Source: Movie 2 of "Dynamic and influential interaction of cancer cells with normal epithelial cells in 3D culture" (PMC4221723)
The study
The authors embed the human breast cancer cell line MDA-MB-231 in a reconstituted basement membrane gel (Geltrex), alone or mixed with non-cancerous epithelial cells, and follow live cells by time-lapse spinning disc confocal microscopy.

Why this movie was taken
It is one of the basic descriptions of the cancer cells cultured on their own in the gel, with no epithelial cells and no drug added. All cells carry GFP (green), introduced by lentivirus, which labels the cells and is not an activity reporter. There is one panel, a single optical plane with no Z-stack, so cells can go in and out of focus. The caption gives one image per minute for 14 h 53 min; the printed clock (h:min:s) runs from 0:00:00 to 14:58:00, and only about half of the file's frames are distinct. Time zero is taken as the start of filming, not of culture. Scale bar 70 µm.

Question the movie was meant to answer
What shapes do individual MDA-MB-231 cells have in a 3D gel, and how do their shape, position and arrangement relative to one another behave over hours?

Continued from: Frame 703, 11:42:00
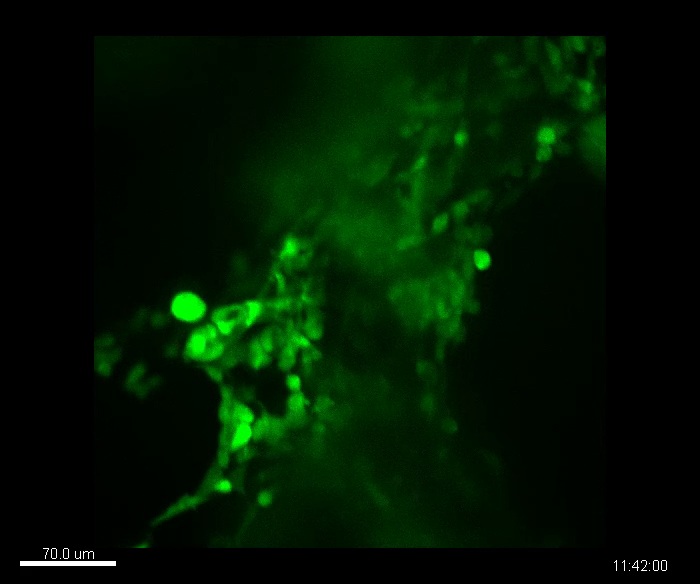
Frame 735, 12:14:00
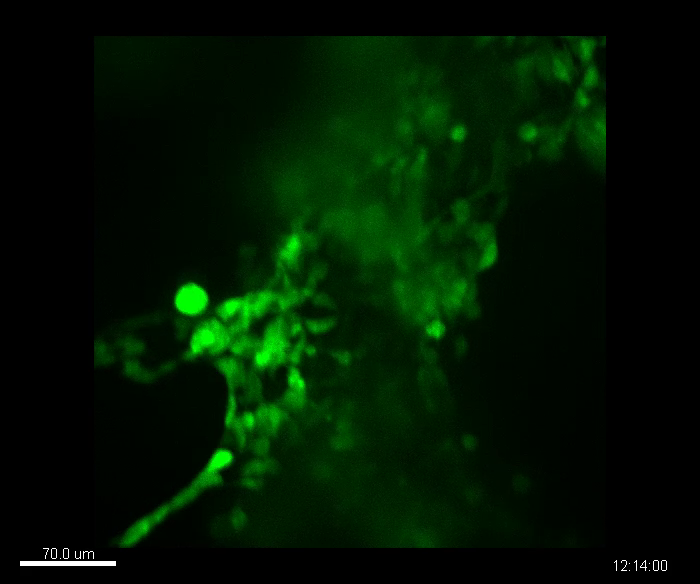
The MDA-MB-231 cells shift from sealing the gap to feeding the strand that leads away from it. The outgoing strand thickens into a straight, continuous file as spindles line up along it. At its base, the bright cell on the concave edge stretches along the strand by 12:08. Its rear then lets go: between 12:12 and 12:14 the trailing end springs about 20 µm down the strand and becomes blunt and very bright. At 10 µm/min or more this is several times faster than the crawling seen here, as expected if rear adhesions fail abruptly in a stretched, contracting cell. The file behind it thins to slender processes.

The stalled gap narrows from about 30 to 20 µm as dim cells fill its side, moving in or rising into the plane. Beyond the lone sphere, separate dim cells link to the cord through a thin arc after 12:08.

On the free edge, the round bright cell flattens into a crescent between 11:58 and 12:14 without dividing, favouring temporary rounding over mitosis. At the outgoing cord's far end, a broad, dim, rounded mass about 50 µm tall now reaches some 20 µm into the field, probably another aggregate being drawn toward the node. The cord's ring-like space opens and closes, supporting cells around a space rather than a vacuole.

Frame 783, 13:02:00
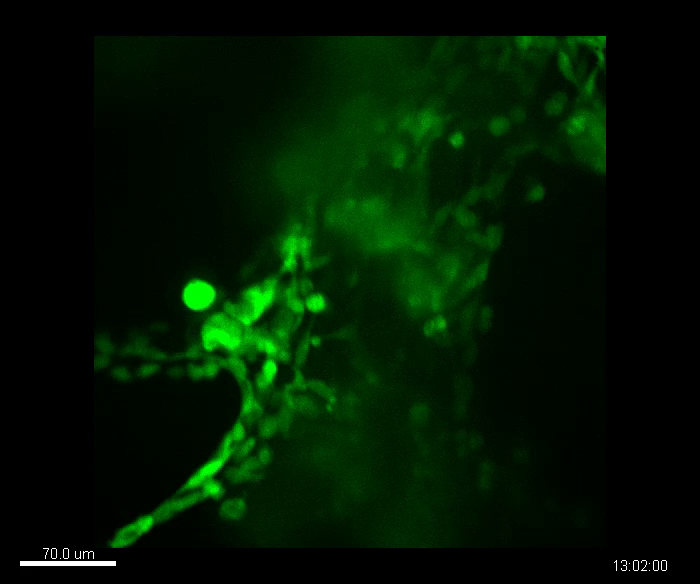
The MDA-MB-231 cells pull the concave rim between the lone sphere's cord and the lower strand into one smooth, continuous arc. By 12:30 the bright cell's blunt rear has tapered into a spindle, so its retraction was temporary and it probably regripped the rim. Spindles then stack behind it, and the arc moves about 10 µm nodeward by 13:02 while the narrowed gap behind it is largely lost, consistent with tension shared along the file. Beyond the lone sphere, loose cells line up as a thin, straight strand and a beaded row; the sphere itself creeps only about 6 µm.

On the node's inner side, two crescent-shaped cells give way by 12:22 to one round body that persists undivided for 40 minutes; rounding is likely, but a focus change is possible. Below it, a bright cell becomes triangular, and by 12:38 a slender process reaches into cell-poor gel, probably probing for anchorage.

The free-edge crescent gives way to a tapered file by 12:30, supporting re-spreading after temporary rounding. A round cell that had sat on the outgoing cord moves about 24 µm away from it, mostly after 12:38, without visibly elongating, so a cell here can also travel while rounded.

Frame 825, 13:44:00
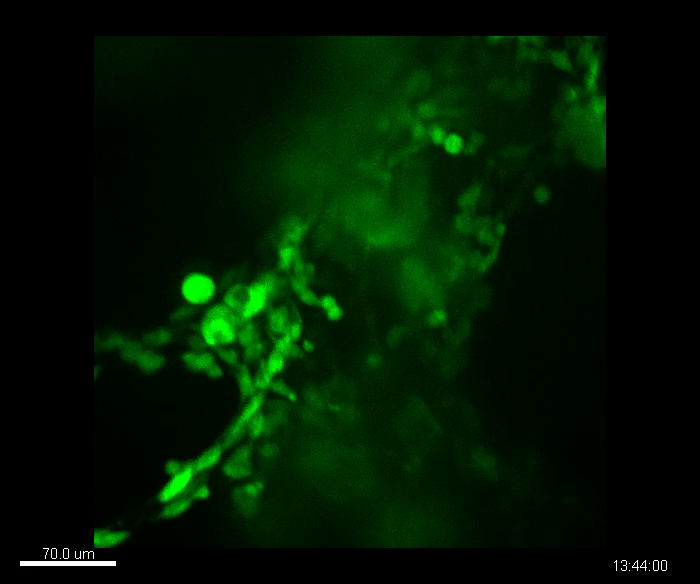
The MDA-MB-231 cells break the smooth arc and reroute the lower strand into the node's interior. By 13:24 the long bright spindle region on the strand resolves into a blunt, compact body near its outer end and a smaller tapered cell behind, as expected if adhesions let go and actomyosin contracts. The blunt body re-elongates by 13:36, probably regripping, while the strand beyond it thins, then breaks by 13:44. Nodeward, the triangular bright cell stretches from 13:16 and joins strand spindles in a straighter file by 13:36, so tension probably shifts inward.

The round body on the node's inner side probably divides. Round since 12:22, it elongates at 13:20, pinches by 13:22 and is two touching bodies by 13:24–13:30, with combined GFP changing only about 10%. The neighbour beside it stays separate as an elongated cell, so it does not account for the pair; unlabelled chromosomes leave this short of proof.

Near the former free edge, the travelling round cell covers another 35 µm, fast at first (about 1.5 µm/min to 13:12), then about 0.8, and touches another. One round neighbour shifts about 14 µm the same way in the first few minutes while another stays put, so shared gel motion may contribute, but the cell then continues alone, favouring amoeboid crawling. Beside the nearly stationary sphere, a ring persists from 13:16, so a vacuolated cell is again possible.

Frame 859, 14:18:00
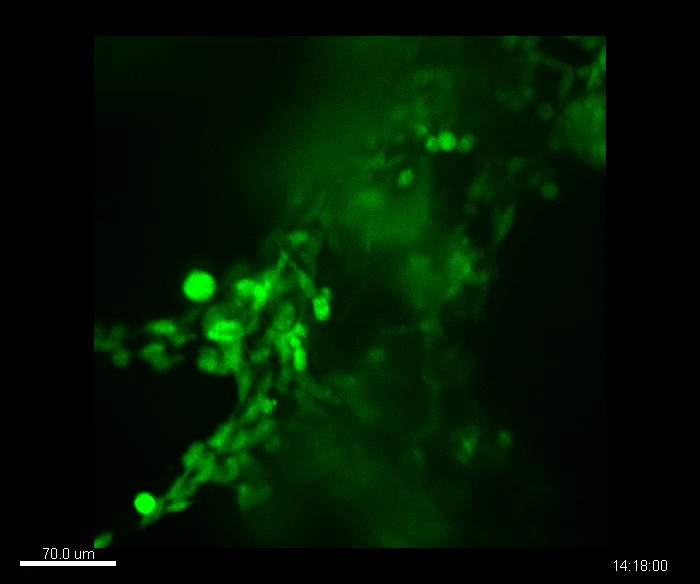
The MDA-MB-231 cells drop the straight inner route and shift the connection back to the outer rim, while the strand's lead cell balls up. That blunt, bright cell shortens after 13:50 and becomes a smooth sphere about 16 µm wide by 14:00. It moves roughly 26 µm outward along the strand by 14:08, about 1.4 µm/min, then stalls, so its regripping was brief. Rear release and cortical contraction would fit. Mitotic rounding is possible, though it has not divided.

Behind it, the taut file gives way to a looser braid of shorter cells. Nodeward, a cell in the inner route rounds between 13:50 and 14:00, and the straight file breaks as it draws away; it re-elongates by 14:18. The slender process nearby retracts by 13:56, and its apparent owner rejoins the strand by 14:12. Meanwhile a smooth concave arc re-forms toward the lone sphere's cord, suggesting tension returns there.

The ring opens by 14:18, weakening the vacuole reading, although focus could contribute. The sphere barely moves.

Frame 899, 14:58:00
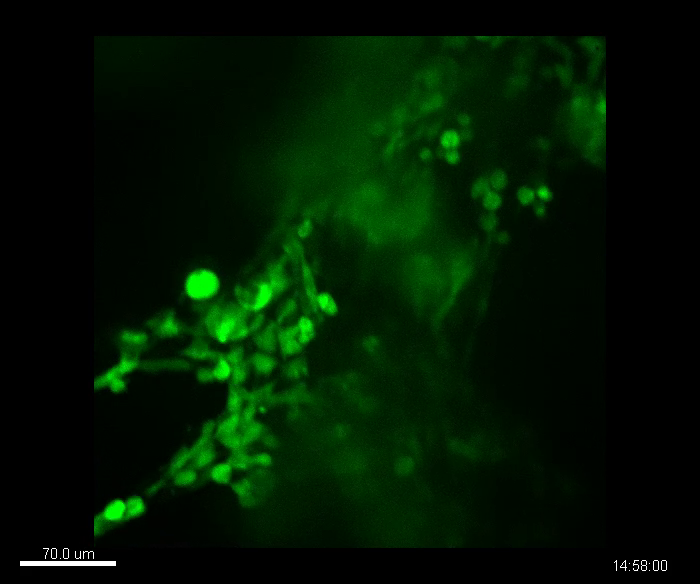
The MDA-MB-231 lead cell on the lower strand re-polarises instead of dividing, making mitotic rounding unlikely. Its sphere becomes angular by 14:24 and pointed by 14:32, edging about 12 µm nodeward by 14:38, then moves outward roughly 29 µm by 14:58 (1.5 µm/min). Regripping followed by traction would explain the reversal. The bright body touching it at the end is probably a strand neighbour, already alongside. Behind them the strand thins to a slender link while its cells bunch nearer the node.

Beyond the lone sphere, scattered cells join into a branched cord by 14:44, including a spindle about 40 µm long that reaches toward the node. In the crowd beside the sphere's cord, packed cells resolve into separate polygonal and tapered bodies from 14:38, and small round clusters replace dim spindles on the far side; both fit loosening adhesions, but focus may contribute.

The sphere again barely moves. Over nearly 15 hours the network endures but its centre does not: the original node is now a dim, out-of-focus mass, and the sharp crowd lies around the lone sphere's cord, with most shapes, links and neighbours proving temporary.

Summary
MDA-MB-231 cells in Geltrex, which they probably grip through integrins and pull with actomyosin, form a multicellular mesh of cords and clusters around cell-poor gaps. At 0:00 spindles already converge on a crowded node. An isolated round cell divides at 4:24–4:28. By 5:08 a bright mass in the node has separated into cell groups, and by 6:28 the node is a more open mesh. Between 8:10 and 9:18 one cell crosses a gap at about 1–1.6 µm/min. Further crossings form by 10:08 and fail by 10:28. Surrounding cells then re-close the gap's open side by 11:36, and after 13:24 the lower strand reroutes twice.

Traction, weak cell–cell adhesion and repeated gripping and release would explain this cycle, although none was measured. The network's sharp centre moves: the original node fades to a diffuse mass, most clearly between 10:36 and 10:50, while cells crowd beside the lone sphere's cord. They may have relocated or left the plane. A second division is likely at 13:20–13:24; neither has a chromosome marker. From about 10:08 a large, dim, rounded mass enters at the outgoing cord's far end.

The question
The movie answers this partly. Individual cells are spindle-shaped, tapered, triangular or round, and cells that can be followed switch between forms within tens of minutes; the strand's lead cell rounds by 14:00 and is pointed by 14:32. Some rounding precedes division and some is reversed by re-spreading, so roundness alone does not identify a state. Positions shift mostly in bursts of about 1 µm/min, as in the 8:10–9:18 crossing, and one cell moves about 80 µm between 10:36 and 13:44 while staying round, so travel does not require a spindle. Cells line up in files, bead, cluster and exchange neighbours (compare 5:32, 9:18, 11:42 and 14:58), so the mesh outlasts particular links. One plane, saturation and uncertain identities prevent full tracking, true 3D shapes and a reliable count of each form.

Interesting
1. Cells facing each other across a gap extend toward one another before touching (8:44, 9:28–9:48). They may sense each other's pull through the matrix. Moderately confident in the pattern, low in the cause: image fibres or embedded beads, cut the gel between tips by laser, and inhibit myosin or β1-integrin.

2. The lone sphere stays round, about 21–25 µm wide, for nearly 15 hours, yet moves about 95 µm in all. A dim body in the gel beneath its cord drifts the same way, while out-of-focus signal in a field corner does not shift along the sphere's main direction, so local gel movement fits better than stage drift. A similar round body about 28 µm wide also persists and drifts in the study's Movie 1, becoming pear-shaped. It could be a large, dying or arrested cell, or a tight cluster. Confident in the shape and motion, unsure of identity: use nuclear and viability dyes, Z-stacks and fixed beads.

3. Round cells here include dividing, travelling and temporarily detached cells, and by 14:58 small round bodies sit in grape-like groups where the free edge and outgoing cord had been. In 3D collagen most of these cells round up to divide but over a quarter do not (PMC4872764), so divisions may have been missed. High confidence in the 4:24 division, low in what the late groups are: add histone, caspase and membrane reporters and vary light dose.

